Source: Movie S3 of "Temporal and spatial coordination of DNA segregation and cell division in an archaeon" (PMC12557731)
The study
The authors use live imaging, immunofluorescence, genetics and simulations in the archaeon Sulfolobus acidocaldarius to ask how DNA segregation and cell division relate to each other. CdvA is an archaeal division-ring protein that recruits the ESCRT-III homologue CdvB.

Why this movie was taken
It is one of three example movies (S3 to S5) of live cells expressing CdvAΔE3B, an HA-tagged truncated CdvA lacking the CdvB-binding E3B domain, from an arabinose-inducible plasmid. Grey is the membrane (CellMask Deep Red); cyan is DNA (SYBR Safe is the DNA dye named for live imaging). Single small cropped view; other cells may enter it. Cells were held under a Gelrite pad at 75 °C on a spinning-disc microscope. The methods give one image per 15 s for up to 2.5 h, but about half of the file's 600 frames seem to be repeats, so time per file frame is uncertain. The scale bar's length is not stated for the movie (1 µm in the paper's figures).

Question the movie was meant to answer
How do the DNA and the cell outline behave over time in a cell expressing truncated CdvA?

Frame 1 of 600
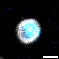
This is a single cell of Sulfolobus acidocaldarius, a heat- and acid-loving archaeon that divides using relatives of the eukaryotic ESCRT-III machinery. In other work, CdvA forms a ring at midcell on the inner face of the membrane and recruits CdvB through its E3B domain. CdvB in turn templates CdvB1 and CdvB2, and once the proteasome removes CdvB, the remaining polymer constricts and Vps4 disassembles it. The cell normally coordinates this with separation of its two replicated chromosomes, so each daughter inherits one.

Here the cell carries a plasmid for CdvA that cannot bind CdvB. Truncated CdvA probably competes with native CdvA and weakens or blocks the ring, which lets the experiment ask whether DNA can still separate, and stay apart, when division is disturbed.

At this moment the cell shows no sign of dividing: CellMask outlines a nearly round body with no furrow. Its DNA forms one broad mass pressed toward one side, leaving DNA-poor cytoplasm opposite, so no two nucleoids are resolved. Such a cell could be in G2, with replicated but unseparated chromosomes, but the dye pattern alone cannot establish its DNA content. Neither CdvA nor the ring is labelled, so their state must be inferred.

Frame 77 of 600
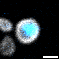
The cell remains in a pre-division state, neither separating its DNA into two masses nor starting to constrict. CellMask still traces a smooth, nearly round outline. For most of the interval the SYBR-stained DNA stays as one mass against the same side, with DNA-poor cytoplasm opposite, which suggests membrane contact or crowding there. The hold isn't firm: near the end the nucleoid comes to the cell centre for about five images, a little over a minute at 15 s each, then returns to its old side. The near-white patches over the DNA fade steadily, mostly in the first half, making the mass look more uniform and smaller. Membrane signal over the whole cell hardly changes after the first few images, so the DNA dye is probably fading out of display saturation. That makes the shrinkage weak evidence for compaction.

Smaller cells drift in and change position around this one, which barely moves. Their DNA signal is faint and scattered, with no clear nucleoid. They could be DNA-poor products of faulty divisions, but poor staining or lying out of focus, especially for the dimmer one, could also explain it. Their origin was not seen.

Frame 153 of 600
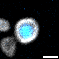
The nucleoid leaves the side it had mostly occupied and stays near the centre, but the cell still hasn't begun segregation or division. The SYBR-stained DNA works inward during roughly the first third of the interval, then remains central, ending slightly toward the opposite side with DNA-poor cytoplasm around most of it. In other work, S. acidocaldarius DNA passes from a membrane-associated state to a mobile phase before it compacts into two chromosomes (PMC13584746); this release may be that change, though contact with the membrane itself isn't resolved here. The slightly uneven cell outline keeps its shape and orientation while the DNA moves, so the nucleoid is more likely moving through the cytoplasm than being carried by a rolling cell.

The DNA ends as a smaller, rounder mass. Chromosomes may be compacting ahead of separation, but fading dye or a view of the same mass from another angle would look similar, and no second nucleoid appears. CellMask shows no furrow, so the effect of truncated CdvA on division remains untested here. The dim neighbour, which shows no nucleoid, comes to rest beside the cell, while a brightly membrane-stained one edges briefly into view.

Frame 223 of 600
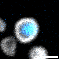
The nucleoid stays single and mobile, and the cell has still not begun segregation or furrowing. The SYBR-stained DNA holds near the cell centre for most of the interval, leans slightly toward the brightest stretch of membrane, then moves within about two minutes to one edge. There its signal overlaps the CellMask rim and leaves DNA-poor cytoplasm on the opposite side. The mass now has a dimmer flank facing the interior, so the earlier rounding may have reflected orientation as much as compaction. That flank is continuous with the bright part, so it isn't a second chromosome mass.

The cell outline keeps its orientation while the DNA moves, which favours nucleoid movement over whole-cell rolling. The brighter stretch of membrane also stays in place, but a mobile membrane dye is a poor landmark.

A brightly membrane-stained cell, in view on and off during the interval, ends beside this one with almost no DNA signal. It may lack DNA, but its filled-in membrane signal suggests the focal plane grazes its surface and could miss a nucleoid.

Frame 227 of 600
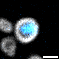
The cell remains undivided over this short interval: CellMask shows an unbroken round outline, and the SYBR-stained DNA stays as one mass overlapping the same edge, shifting a little from image to image. The nucleoid's dimmer flank brightens and its border shifts slightly, but no more than it flickers from frame to frame, so this isn't evidence of segregation. One minute without a larger move is too short to say whether the nucleoid has settled.

The neighbours are more mobile. The brightly stained one moves away, returns and withdraws again, a back-and-forth motion that fits a loosely confined cell being jostled, probably by thermal motion or fluid flow, rather than directed swimming. It shows only scattered DNA signal even when most of it is in view. The dim neighbour now shows a darker interior inside its membrane rim, still without a nucleoid. If this plane does cut through its interior, that modestly strengthens the case that it is DNA-poor, though weak staining remains possible.

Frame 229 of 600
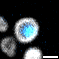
The nucleoid makes a quick sideways shift inside the undivided cell. The SYBR-stained DNA first holds its position, then in the latest step shifts by a small fraction of the cell's width along the edge, toward the brightest stretch of membrane. It leaves DNA-poor cytoplasm where it had been. The cell outline stays put, favouring nucleoid movement over rolling of the whole cell. A quick, short shift sideways fits jostling in the cytoplasm better than segregation, which should pull the DNA into two masses. Here it stays as one, and CellMask shows no furrow.

The brightly stained neighbour comes back toward the cell while another withdraws, continuing the loose jostling. The returning cell shows only traces of DNA signal at its margin, but its membrane signal is now so strong across its body that it could mask a nucleoid, so its DNA content cannot be judged here.

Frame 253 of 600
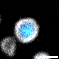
The nucleoid swings between one side and the cell centre, and ends central in a still undivided cell. For most of the interval the SYBR-stained DNA shifts back and forth along the same edge as one dense mass, with one brief move inward about two minutes before the end. Over the last two images it moves inward again, no longer overlapping the CellMask rim as strongly, so DNA-poor cytoplasm now surrounds most of it.

The mass looks broader than in the images just before, but no broader than it was earlier in the interval, and its total DNA signal hasn't fallen. A disc-like nucleoid turned more face-on would explain that better than loosening before segregation. The brighter patches within it are no larger than pixel-scale flicker, so they aren't two resolved chromosome masses.

The rim stays unbroken and unfurrowed. The brightly stained neighbour keeps moving in and out, while the dim one stays close by and still shows no nucleoid.

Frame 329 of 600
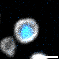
The nucleoid's stay at the centre is brief: it returns to the periphery, stretches along it, then rounds up again, with no sign of segregation. Within a minute or so the SYBR-stained DNA is back at the cell edge. For about seven minutes it forms an elongated mass lying parallel to the rim, roughly 1.3 times longer than wide, while it works gradually around toward the brightest stretch of membrane. No gap divides it, so this is more likely a flattened nucleoid seen partly edge-on or moulded against the rim than two chromosomes parting. It then becomes rounder and rests off-centre beside that membrane, with DNA-poor cytoplasm on the far side.

The cell outline keeps its orientation throughout, so nucleoid movement again fits better than whole-cell rolling. The long stay at the periphery could reflect weak membrane contact or simply crowding in a small cell.

CellMask shows no furrow or elongation, and the DNA remains one mass, so any effect of truncated CdvA on division is still untested here. The dim neighbour stays alongside, its interior still lacking a visible nucleoid.

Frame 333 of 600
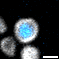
The nucleoid widens slightly and eases inward from the brightest stretch of membrane, still as one mass in an undivided cell. The SYBR-stained DNA broadens almost at once, by only a few percent, but stays near that membrane. In the latest step it pulls slightly inward, and its signal becomes a little dimmer and more even. A flattened nucleoid tipping toward face-on view would do this, as would some loosening of the DNA or a small focus change. Its brighter patches are only flicker-sized, so the chromosomes are still not resolved as two masses. The bright membrane stretch stays in place, and CellMask shows no furrow.

The brightly stained neighbour comes close, withdraws and returns, as a loosely confined cell would. Its membrane signal is now less saturating and shows only scattered DNA specks, which modestly supports its being DNA-poor, though a grazing focal plane could still miss a nucleoid.

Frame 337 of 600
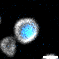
The nucleoid swings outward toward one end of the brightest stretch of membrane, still as one mass in an undivided cell. The SYBR-stained DNA stays near the cell centre at first, then shifts toward that side mostly in one step and is still there in the next image, widening the DNA-poor cytoplasm behind it. Its signal is strongest beside the membrane and dimmer toward the interior, so the more even look at the end of the last interval was temporary. A flattened nucleoid tilting as it moves would explain this without any change in compaction. Repeated visits to this side hint at a weak, reversible membrane association, though chance movement in a small cell could do the same.

The brightly stained neighbour withdraws almost out of view, yet the bright membrane stretch persists, so it belongs to this cell and isn't light from the neighbour. Why it is brighter is unclear: there is still no furrow, and CellMask doesn't report the division ring.

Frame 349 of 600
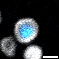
The nucleoid keeps rocking between the cell centre and the brightest stretch of membrane. The SYBR-stained DNA moves to the centre, swings back toward that membrane, then returns inward and ends slightly off-centre, with a rim of DNA-poor cytoplasm around most of it. The first swings each finish between successive images and the later ones are smaller. Such quick reversals fit jostling of a loose nucleoid better than steady directed transport, though images 15 s apart cannot tell thermal from active forces. They also weaken the case for membrane association: any contact there must be brief.

The DNA still forms one mass, and CellMask shows neither furrow nor elongation, so the cell has not visibly begun segregation or division.

The brightly stained neighbour also comes and goes. Its membrane signal changes from moderate to saturating between visits, probably because it bobs or rolls through the focal plane, so its few DNA specks remain poor evidence that it lacks a nucleoid.

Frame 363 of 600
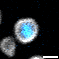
The nucleoid stays near the middle of the undivided cell, making only small excursions. The SYBR-stained DNA draws into a rounder mass at the centre, drifts slightly away from the brightest membrane stretch, then returns toward it and ends close to where it began. Because it now spends most of its time surrounded by DNA-poor cytoplasm, stable anchoring to that membrane looks still less likely; loose confinement with jostling is probably enough to explain the motion.

At the end the mass is somewhat narrower and longer, lying roughly across the cell from the bright membrane. Chromosomes could stretch like this before separating, but no gap divides the DNA, and a flattened nucleoid turning partly edge-on has probably produced similar, short-lived shapes before. CellMask shows no furrow or matching elongation of the cell, so neither segregation nor division has visibly started.

The brightly stained neighbour stays beside the cell for most of the interval, bobbing in and out, and is almost out of view at the end, while the dim one stays alongside without a resolved nucleoid.

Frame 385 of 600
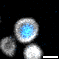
The nucleoid's elongated shape proves temporary, so it wasn't the start of chromosome separation. The SYBR-stained DNA broadens into a rounder mass within a few images, then leans toward the brightest membrane stretch for about four minutes, most of the interval. By the end it has eased only partway back, with DNA-poor cytoplasm around it. These small, reversible excursions again fit a loosely confined nucleoid that shifts and tilts. Its slightly dimmer, more even signal at the end could reflect a more face-on view and doesn't establish decompaction.

The DNA remains one mass, and CellMask shows a smooth outline with neither furrow nor sustained elongation. The cell may simply not have reached division, or truncated CdvA may be delaying it. Without a ring or cell-cycle marker, waiting alone cannot tell these apart.

The brightly stained neighbour bobs in and out beside this cell without visibly deforming it. It still shows only DNA specks, while the dim one stays in place with a darker interior and no resolved nucleoid.

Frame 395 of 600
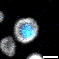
The nucleoid stays slightly off-centre toward the brightest membrane stretch, within a cell that hasn't begun segregation or division. The SYBR-stained DNA keeps about the same distance from the centre through the interval and, at the end, shifts sideways along that side, leaving more DNA-poor cytoplasm behind it. Similar leans have reversed before, so this probably reflects jostling and tilting rather than anchoring. Repeated visits to this side keep brief membrane contact possible but don't demonstrate it. The faint DNA signal reaching toward the opposite rim is speckled and no larger than flicker, so it isn't a separating chromosome.

CellMask shows no furrow or sustained elongation. The brightly stained neighbour bobs in and out without altering this cell's outline. Another cell edges partly into view with some DNA signal, but too little of it is visible to judge its nucleoid.

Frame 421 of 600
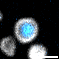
The nucleoid leaves the brightest membrane stretch and recentres, so the latest lean was also temporary, and the cell remains undivided. The SYBR-stained DNA stays close to that membrane for the first few minutes, then works back to the middle in small steps, ending as a broad, round mass ringed by DNA-poor cytoplasm. Its slightly more even signal, without the dense patch beside the membrane, fits a loose nucleoid tilting back toward face-on view; no gap suggests two chromosome masses. CellMask shows no furrow or elongation, so truncated CdvA's effect on division still can't be read from this cell.

The brightly stained neighbour moves in and out many times while the nucleoid's lean holds steady, so its visits probably don't drive the nucleoid. It shows only a DNA speck at its margin; its near-saturated membrane signal could still hide a weak nucleoid.

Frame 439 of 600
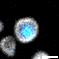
The nucleoid repeats its small excursion from the cell centre toward the brightest membrane stretch, and the cell still shows no segregation or division. The SYBR-stained DNA stays central as a round mass for most of the interval, leans toward that side for about a minute, and is already easing back in the last image. It ends densest on the side of that membrane, with a dimmer flank reaching back across the centre. The flank is continuous with the dense part, so it isn't a second chromosome mass; a loose, flattened nucleoid tilting as it shifts would look like this, and earlier leans have all reversed. The recurring direction may mean brief membrane contact or just an uneven space within the cell. CellMask shows no furrow or elongation.

The brightly stained neighbour moves in and out both while the nucleoid is central and while it leans, so it doesn't obviously drive the movement. The dim neighbour gains a few DNA specks, but these are flicker-sized and don't form a nucleoid.

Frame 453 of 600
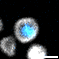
The nucleoid briefly eases inward and then shifts outward, still as one mass in an undivided cell. The SYBR-stained DNA lies near the middle at first, then moves sideways over the last minute or two. This time it ends against the rim beside the brightest membrane stretch rather than directly on it. That weakens the idea that this stretch holds the DNA; a loose nucleoid settling against different parts of the periphery explains the motion more simply. Its denser outer side and dimmer inner flank remain continuous, so the chromosomes aren't resolved as two masses.

CellMask shows no furrow. The rim near the DNA looks slightly straighter at the end, but small outline changes like this have come and gone. The brightly stained neighbour moves in and out at every nucleoid position, again without any obvious link to its movement.

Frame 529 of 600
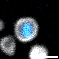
The nucleoid first presses farther toward the rim, then wanders around the inner part of the cell, still as one mass. The SYBR-stained DNA stays at that edge for about three minutes, then comes off it and lies beside the brightest membrane stretch for much of the interval, slipping sideways along it and back, and ends near the centre. This changing route again fits a loose nucleoid moving within the cytoplasm better than DNA held at one membrane site or pulled apart.

Over the last couple of minutes the DNA becomes slightly elongated toward the bright membrane. Tilting or some stretching could explain this; the dark gaps within it are only flicker-sized, so they don't separate two chromosomes. The straighter rim noted last time has rounded again and wasn't an early furrow. With no sustained change in CellMask outline, truncated CdvA's effect on division remains unreadable here.

The brightly stained neighbour stays beside the cell, bobbing in and out, and still shows only DNA specks at its margin.

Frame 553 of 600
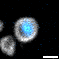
The nucleoid is now distinctly elongated and draws away from the brightest membrane stretch, inside a cell that still hasn't begun segregation or division. The SYBR-stained DNA starts near the centre, about 1.3 times longer than wide, with its long axis running across the cell from that membrane. It keeps this shape for the whole interval, about six minutes, longer than the brief stretch seen around frame 363. In the second half it eases away from the bright membrane and ends slightly off-centre with wider DNA-poor cytoplasm on the flank it left. Chromosomes might stretch like this on the way to separation, but no gap divides the mass, and a flattened nucleoid held edge-on would look the same. Fainter DNA signal reaching the opposite rim is continuous with the main mass, so it isn't a second chromosome.

CellMask shows no furrow and the cell doesn't elongate with its DNA. The brightly stained neighbour stays alongside until the last step, then is gone, having left either the view or the focal plane. So abrupt a disappearance means it is only loosely confined, while this cell's steady position and outline suggest firmer trapping under the pad.

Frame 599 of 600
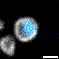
The nucleoid keeps its elongated shape for several more minutes, swings out to the periphery, and the movie ends with the cell neither segregating its DNA nor dividing. The SYBR-stained DNA stays near the centre at first, drifts toward one flank, reaches the rim around frame 580, comes briefly inward, then goes back out. It ends off-centre and rounder, near the side it occupied at the start, with DNA-poor cytoplasm opposite. So a stretch lasting about 15 minutes has passed without splitting the DNA; its dark gaps were only flicker-sized. In this study's wild-type movies, by contrast, two clear DNA masses appear and a furrow follows within roughly that time.

Across the movie, the nucleoid has shifted and changed apparent shape reversibly while the cell outline kept its orientation, as expected of DNA moving within the cytoplasm. CellMask never showed a lasting furrow. Truncated CdvA may be blocking or delaying division, but an untreated cell in a long G2 could look the same. Without a cell-cycle marker, this cell alone cannot show whether segregation depends on the division ring. The dim neighbour shows no more DNA signal than this cell's own DNA-poor cytoplasm, and the brightly stained one does not return.

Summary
In *Sulfolobus acidocaldarius*, other work shows that CdvA marks midcell and recruits CdvB through its E3B domain. This builds the ESCRT-III ring that cuts the cell in two, normally in step with chromosome separation. Truncated CdvA lacks that domain and probably interferes with ring assembly.

The cell here stayed undivided throughout, with a nearly round CellMask outline and its SYBR-stained DNA in a single mass. The nucleoid lay against one side until about frame 95, apart from a brief visit to the centre at 71–75. From then on it was mobile: central by 100–200, at the edge by 221, stretched along the rim at 261–290, rocking at 337–363, central again at 422–434, at the rim at 457–464, elongated across the cell from about 521 to 580, and off-centre near its first position at 599. Each change of shape reversed. All 600 file frames are different images, so at 15 s each the movie covers about 150 min. Small neighbours with little DNA signal came and went.

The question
Largely yes, for this cell. The DNA remains one mobile mass, and the outline never elongates (length to width about 1.05–1.1) or develops a furrow. Candidate early steps, such as the DNA stretched along the rim at 261–290, the straighter rim at 453 and the long elongation at 521–580, all passed without a second mass.

The study's two wild-type movies show what was absent: the single mass splits into two, and a furrow or two daughters follow about 50 frames, or 12 min, later if their interval is also 15 s. The other two truncated-CdvA movies, S4 and S5, are described by the authors as arrested in a mobile-DNA phase, and this cell looks the same. A review reports that DNA normally goes from membrane-associated to mobile to two compact chromosomes, and that segregation waits for the division ring (PMC13584746). This cell fits an arrest at the mobile stage, but cannot prove it: ring and cell-cycle stage are unlabelled, the wild-type examples were shown because they divide, and G2 is normally long.

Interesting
First, the nucleoid moves often while the cell stays put. It shifts by about 5% of the cell radius between images, yet its mean-square displacement only triples over sixteen times longer, as for confined motion. The outline keeps its orientation, so I am fairly sure the DNA moves inside the cell rather than the whole cell rolling. Images 15 s apart cannot separate thermal from active motion; faster three-dimensional tracking in control and energy-depleted cells would.

Second, the cell shows no obvious growth: its projected area stays within about 5% over 150 min. With a doubling time near 4 h (PMC13584746), an evenly growing sphere should gain about a third in area. It may be arrested or stressed by the truncated protein, dyes or light. Confidence is moderate, because depth is unseen. Volume measurements in empty-plasmid cells under the same illumination would test this.

Third, the small neighbours show only DNA specks. The dim one has no more DNA signal than this cell's own DNA-poor cytoplasm, so I am fairly sure it has no nucleoid in the imaged plane. The bright one's membrane signal could hide a nucleoid. They could come from divisions that left DNA behind, or be damaged cells; their origin is unknown. Lineage tracking, z-stacks and flow cytometry against controls would test it.

